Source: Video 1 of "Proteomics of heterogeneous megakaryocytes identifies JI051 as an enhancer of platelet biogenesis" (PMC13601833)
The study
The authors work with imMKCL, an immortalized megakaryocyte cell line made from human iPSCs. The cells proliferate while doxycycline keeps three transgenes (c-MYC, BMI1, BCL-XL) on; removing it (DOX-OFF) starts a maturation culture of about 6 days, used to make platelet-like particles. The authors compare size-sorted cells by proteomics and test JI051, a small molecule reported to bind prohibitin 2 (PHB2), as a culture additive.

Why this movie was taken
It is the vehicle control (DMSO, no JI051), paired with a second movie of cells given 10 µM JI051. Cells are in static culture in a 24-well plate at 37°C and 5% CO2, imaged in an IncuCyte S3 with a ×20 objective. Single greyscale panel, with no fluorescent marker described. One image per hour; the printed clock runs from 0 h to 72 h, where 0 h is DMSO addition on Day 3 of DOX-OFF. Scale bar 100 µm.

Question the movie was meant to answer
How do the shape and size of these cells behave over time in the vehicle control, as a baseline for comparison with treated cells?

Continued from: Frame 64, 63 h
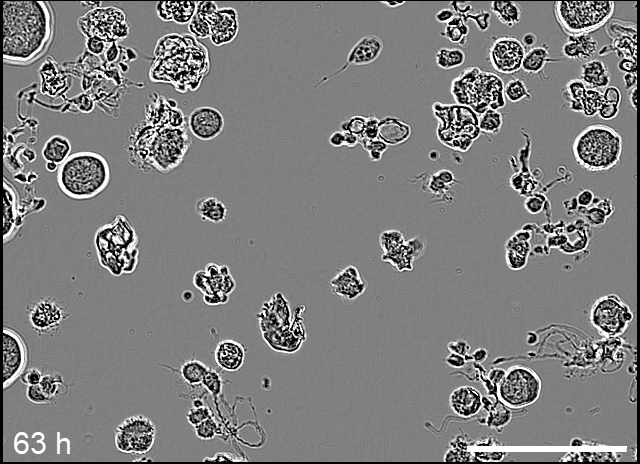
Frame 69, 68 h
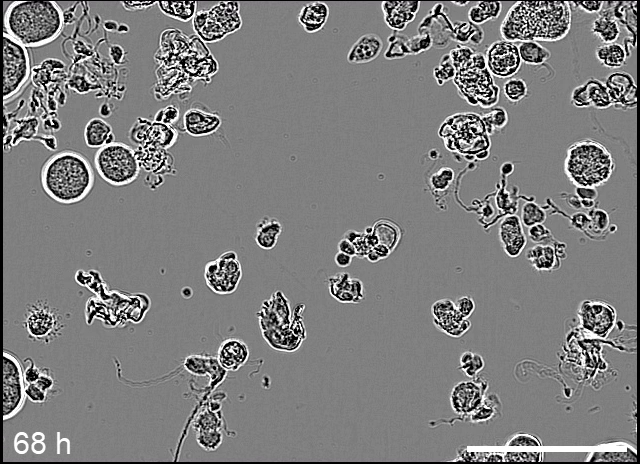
Proplatelet-like extension is now sustained in several small-cell groups, with shafts remodelled within an hour. The lower-left group exchanges its loops for two wavy threads reaching about 50 µm outward and, by 68 h, a thick shaft that runs beyond the field. In the right-hand group, knobbed processes become a branched, curving network with round tips. The lower-right cluster's sheaf straightens, then curls and shortens. This fits microtubule-driven elongation with repeated bending and retraction, but no release is clearly caught.

Other cells lose their compact form. The folded, formerly spiny cell at left unwraps from 64 h into an irregular body about 45 µm long with thick arms, either early conversion of membrane reserve or collapse. The cell that looked pale at 0 h, which has flattened and re-rounded in nearly the same place ever since, turns granular and fringed at 67 h, then tapers at 68 h with a fine thread.

The smooth cell of about 27 µm near the left-hand fragments separates cleanly from the ragged material by 65 h. The tailed cell near the top has withdrawn its tail by 65 h, favouring adhesion. The round right-hand giant is scalloped by 68 h but threadless, and another giant at the top edge becomes elongated, so not every giant stays round.

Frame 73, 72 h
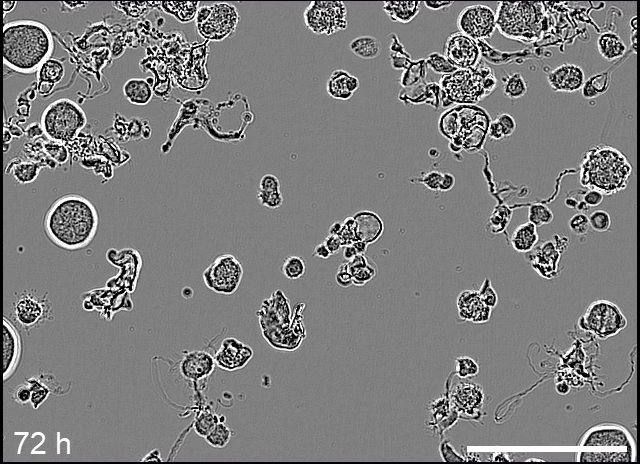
The small cells are now rebuilding themselves into processes, with the clearest conversion of a whole cell so far. The tapered cell near the left-hand fragments, about 22 µm long and traceable in place to the pale, flattened cell of 0 h, opens by 69 h into a thin body with thick arms and fine threads. By 70 h it has a swollen-ended arm and a beaded arc, and spans about 55-60 µm through 72 h. Microtubule extension drawing on a membrane reserve fits these beads best, though collapse is possible and the change happened within one unobserved hour. If the match is right, a cell can spread and re-round for almost three days before converting.

Elsewhere extension stays reversible. The right-hand network contracts, then forms knotted threads up to about 50 µm reaching the scalloped giant; the lower-right cluster shortens by 71 h and throws out a long loop by 72 h. The lower-left elongated cell rounds up while its shaft persists.

Giants end in different states. The left-hand one stays smooth at about 30 µm, but the one at the top edge draws into a teardrop at 69 h and two necked lobes at 70 h, then appears as two touching round bodies at 71-72 h. That could be division or a furrow not yet regressed, but a second cell or an unseen link beyond the field cannot be excluded. No platelet release is clearly observed.

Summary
These iPSC-derived megakaryocytes, three days after transgene shut-off, mature out of step, as other imMKCL work reports for static culture (PMC12194186). Known maturation couples endomitotic enlargement to a membrane reserve, from which proplatelets extend.

Through about 40 h, most cells remain compact while their cortex switches between smooth, spiny and blebbed; fine strands already appear at 0-5 h, but their source is unclear. Cells that can be followed hour by hour enlarge. Several large cells cleave partly and become single again (3-4, 26-28, 41-43, 42-44, 54-57 and 59-63 h), consistent with failed cytokinesis or contraction. Other cells fragment or become clear sacs from about 36 h, suggesting death.

From 44-51 h, small cells extend curved, knob-ended threads up to about 55 µm, later about 70 µm, the best evidence for proplatelets. These bend, retract or break, and re-form. Fragment-like bodies gather at the left edge by 59-61 h, and by 70-72 h one cell has probably converted into a beaded, branched body. Platelet release is never clearly caught.

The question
The movie largely answers it for this field. Shape is dynamic: compact cells with reversible surface changes dominate at 0-40 h, then long processes and irregular bodies become common (51, 72 h). Size increases in individual cells. The longest-tracked large cell widens by about a fifth between 4 and 30 h, roughly doubling in volume, then nearly plateaus at about 36 µm. A central cell widens by about a third between 0 and 50 h, more than doubling in volume, and a spiny cell by about 15% by 30 h, while the attached dead remnant keeps its size. Isolated round cells have a median diameter about a fifth larger at 40-49 h than at 0-9 h; it then falls as cells deform, leave or arrive. Giants are present early (about 37 µm at 4 h) and reach about 45 µm at 61 h, with small cells persisting. Drift still limits population counts. In the paired JI051 movie, branched, fragment-like processes already cover parts of the field by about 27-35 h, so the control's later onset is the useful baseline, with only one field of each.

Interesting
1. Large cells indent into two or three lobes and reunite within hours. In endomitosis, low RhoA activity lets the furrow regress (PMC3720647), and the three-lobed cell later widened slightly. But one cell constricted twice within about two hours (59 and 61 h), too close for two cell cycles, and imMKCLs are reported to become polyploid mainly before day 3. Confidence in endomitosis is low to moderate. At 70-72 h one giant may have divided at the field edge. Live DNA and myosin-II labels, imaged every few minutes, would decide.

2. Small cells make most long processes here, while round giants stay mostly threadless. I am fairly confident of the pattern in this field, but other work found that large imMKCLs (over 26 µm) released more platelet-like particles per cell than small ones (under 15 µm), with only a weak size correlation (PMC12194186). Giants may simply convert later, or dying small cells may contribute. β1-tubulin and CD41/CD42b imaging, with ploidy, an apoptosis marker and longer recording of size-sorted cells, would test this.

3. Odd-looking cells are often alive. A pale, flattened cell at 0 h re-rounds many times and probably becomes the beaded cell at 69-72 h; a cell spiny from 0 h grows, then unfolds into thick arms at 64-68 h. Other rough cells end as sacs or fragments. Surface roughness is therefore a poor death marker here. Confidence in reversibility is high; the mechanism is unknown. Annexin V, a caspase reporter and a membrane-impermeant dye would separate the fates, and ROCK or actin inhibitors would test cortical tension.

